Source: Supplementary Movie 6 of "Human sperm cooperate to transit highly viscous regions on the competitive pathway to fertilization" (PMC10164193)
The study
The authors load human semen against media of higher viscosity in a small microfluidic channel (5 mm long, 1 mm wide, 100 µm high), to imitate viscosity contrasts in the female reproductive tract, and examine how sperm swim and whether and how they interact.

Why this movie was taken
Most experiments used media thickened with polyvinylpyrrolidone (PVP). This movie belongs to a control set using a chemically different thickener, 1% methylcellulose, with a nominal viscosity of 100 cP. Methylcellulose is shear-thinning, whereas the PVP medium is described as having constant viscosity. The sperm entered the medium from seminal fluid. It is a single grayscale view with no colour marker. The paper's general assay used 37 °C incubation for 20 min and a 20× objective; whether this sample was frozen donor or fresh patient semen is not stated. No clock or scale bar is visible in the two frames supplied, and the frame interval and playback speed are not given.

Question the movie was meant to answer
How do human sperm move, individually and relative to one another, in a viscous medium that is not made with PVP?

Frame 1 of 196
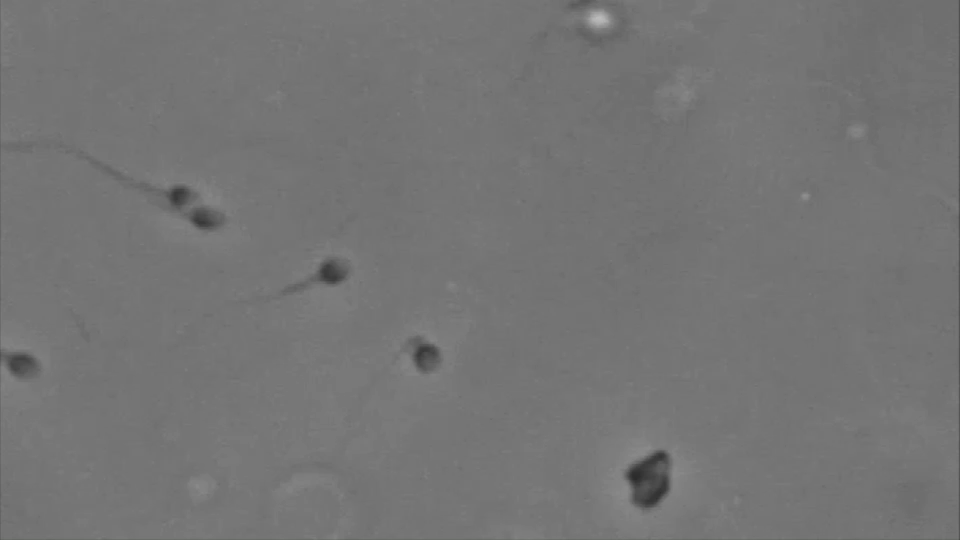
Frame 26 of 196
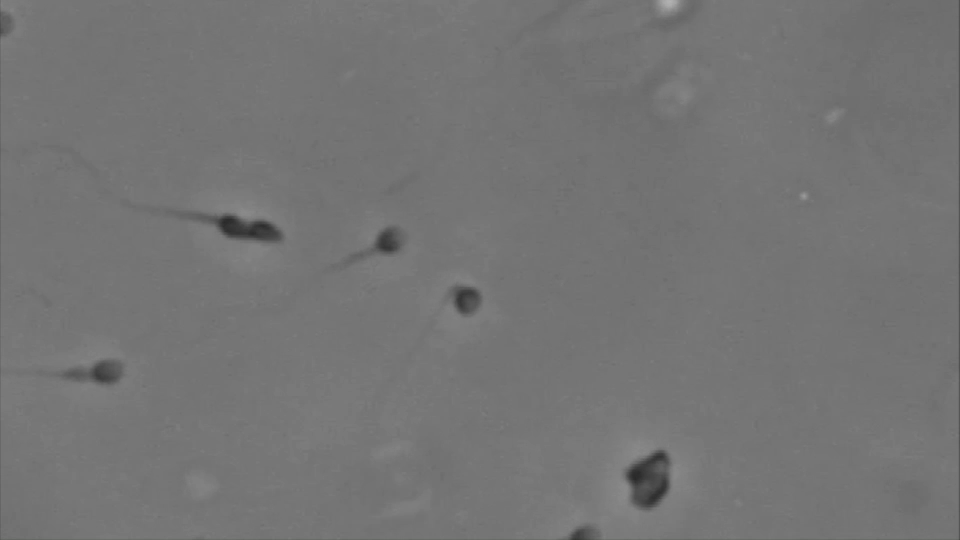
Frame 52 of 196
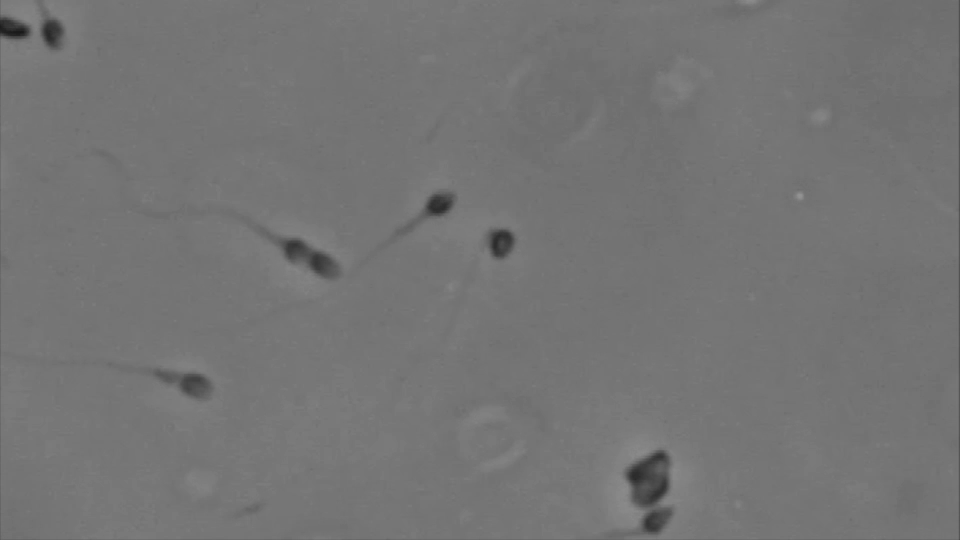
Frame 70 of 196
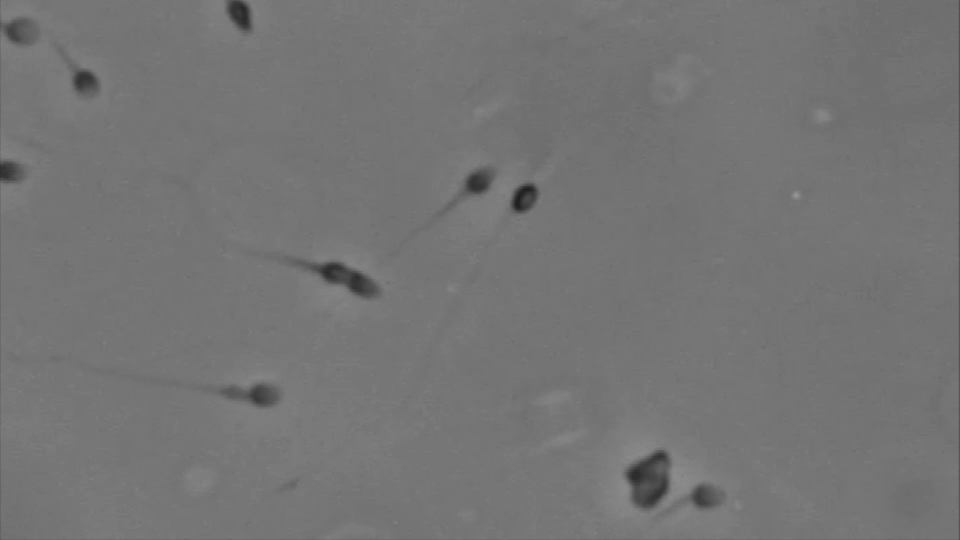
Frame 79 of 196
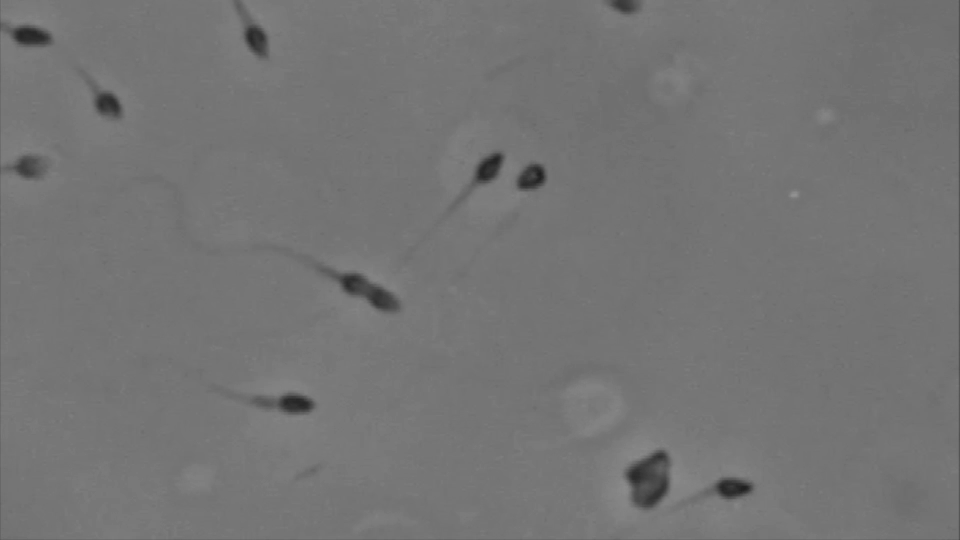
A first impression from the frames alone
The pair's roll seems to stall for roughly 90 frames between two half turns. Seen: the front head sits to one side of the travel line at frame 1, swings through in-line to the other side by about 28-34, and comes back nearly in line by 45-52. It stays close to in line until about 142, is clearly back on the first side at 149-166, and swings to the opposite side by 184-195. Singles turn edge-on repeatedly during 52-142. Inference: the stagger works as a roll clock. It suggests half turns of about 30 frames near the start and end, with a long arrest or small rocking between. This is more specific than a uniformly slower roll. Possible causes are cancelling roll torques from two flagella, the flat double head being held by a wall, or a change in how the two beats align. By-eye angles include beat-driven rocking of several degrees, so the arrest needs measurement.

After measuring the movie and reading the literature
A joined sperm pair nearly stops rolling mid-turn
In one filmed pair of human sperm stuck head-to-neck in a thick fluid, a quick roll was followed by a long stretch of little turning while the pair kept swimming and beating, although single sperm around it kept rolling.

What could not be tested comes first: one focal plane gives no absolute roll angle, roll direction or wall distance, and the beat is too sparsely sampled to compare the two tails. The cause of the stall is therefore open. The claim rests on one pair and one hold.

A rolling human sperm shows its flat head alternately face-on (pale) and edge-on (dark). This pair swims head-to-neck. Tracking both heads in all 106 unique frames shows them darkening and paling together: pale near 8, edge-on near 30, pale near 43, then middling for about 90 frames, edge-on at 146-155, pale at 162-165, dark again by 188. Successive half turns take about 36 and 120 frames. The middling run is 90 frames, against 4-23 in 13 other tracks. Scaled to the fast turn, tilt stays within 30-59 degrees with almost no net drift. Beat-driven yaw, small edge-on and large in pale phases, stays intermediate to large during the hold. Debris is steady, and a nearby single goes edge-on four times meanwhile. So the near-stop is not a camera effect.

Several results narrow the claim. The pair rocks by some 20 degrees during the hold. After about frame 110 the offset to the path drifts, because the path bends, or the pair slowly rolls, or both; only 55-110 is a clear hold. The first reader's 'return to the first side' is partly path bending. My image-similarity interval of 131 frames was too lenient and is dropped. The head axis jumps at 43-44, so some flex is likely.

Repetition is weak. Three pairs in the other methylcellulose movies turn unevenly but show no such hold. A Movie 2 pair in PVP keeps a different pose for about 56 frames, but fails the mid-tilt measure and a single there scores 47 same-pose frames. Movie 9 shows none after removing a frozen title.

The source paper says groups roll less, not that roll pauses; Fig. 1 and the supplement captions show no roll timing. Episodic rolling and a non-rolling joined trio are known in mouse sperm, and pauses at walls in viscous fluid. What is left as new is small: one measured human pair that rolls, nearly stops at an oblique tilt, and rolls again.

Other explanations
1. Continuous but very uneven roll, slowest at 55-110 and creeping through 110-142: 0.12. For: stagger drift, uneven roll in Movie 7 pairs and some singles. Against: net tilt drift near zero over 55-140.
2. Steady slow roll: 0.02. Against: 36 against about 120 frames for successive half turns.
3. Pivoting at the junction without roll: 0.04. For: 20 deg axis jump at 43-44. Against: both heads go edge-on and face-on together.
4. Focus, playback or aliasing artefact: 0.04. Against: debris steady, duplicates even, singles rolling. For: beat undersampled; small shared intensity steps near 81 and 133.
Within the best explanation, rocking back instead of completing turns cannot be excluded (about 0.4).

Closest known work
Nearest: PMC4354980, Babcock 2014 (passages opened): mouse sperm roll episodically or sparsely, and a trio joined at the heads did not roll and swam nearly straight. Same: roll can be intermittent and joined cells may not roll. Left as new: a human pair that rolls, nearly stops at an oblique tilt, and rolls again.
PMC10164193 (source, opened): human groups have reduced rolling; no time course.
PMC4667638, Nosrati 2015 (opened): intermittent non-rolling swimming at walls, in human sperm only above 20 mPa s; singles, head flat to the wall.
PMC10729817 (opened): 36% of non-capacitated human sperm in viscous medium did not rotate; one focal plane cannot give direction; singles.
PMC8387022 and PMC6023239 (abstracts only): rheology-dependent rolling in bovine sperm; alternating roll in mouse sperm.

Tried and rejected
Stagger as the only roll clock (confounded by path bending after about 110). Same-pose interval at threshold 0.55 (too loose: spans edge-on and face-on frames). Head width (19-23 px throughout, too coarse). Movie 9's 98-frame run (frozen title). Movie 7 lower-left single (weak, noisy contrast). Roll direction and real time (not recoverable).

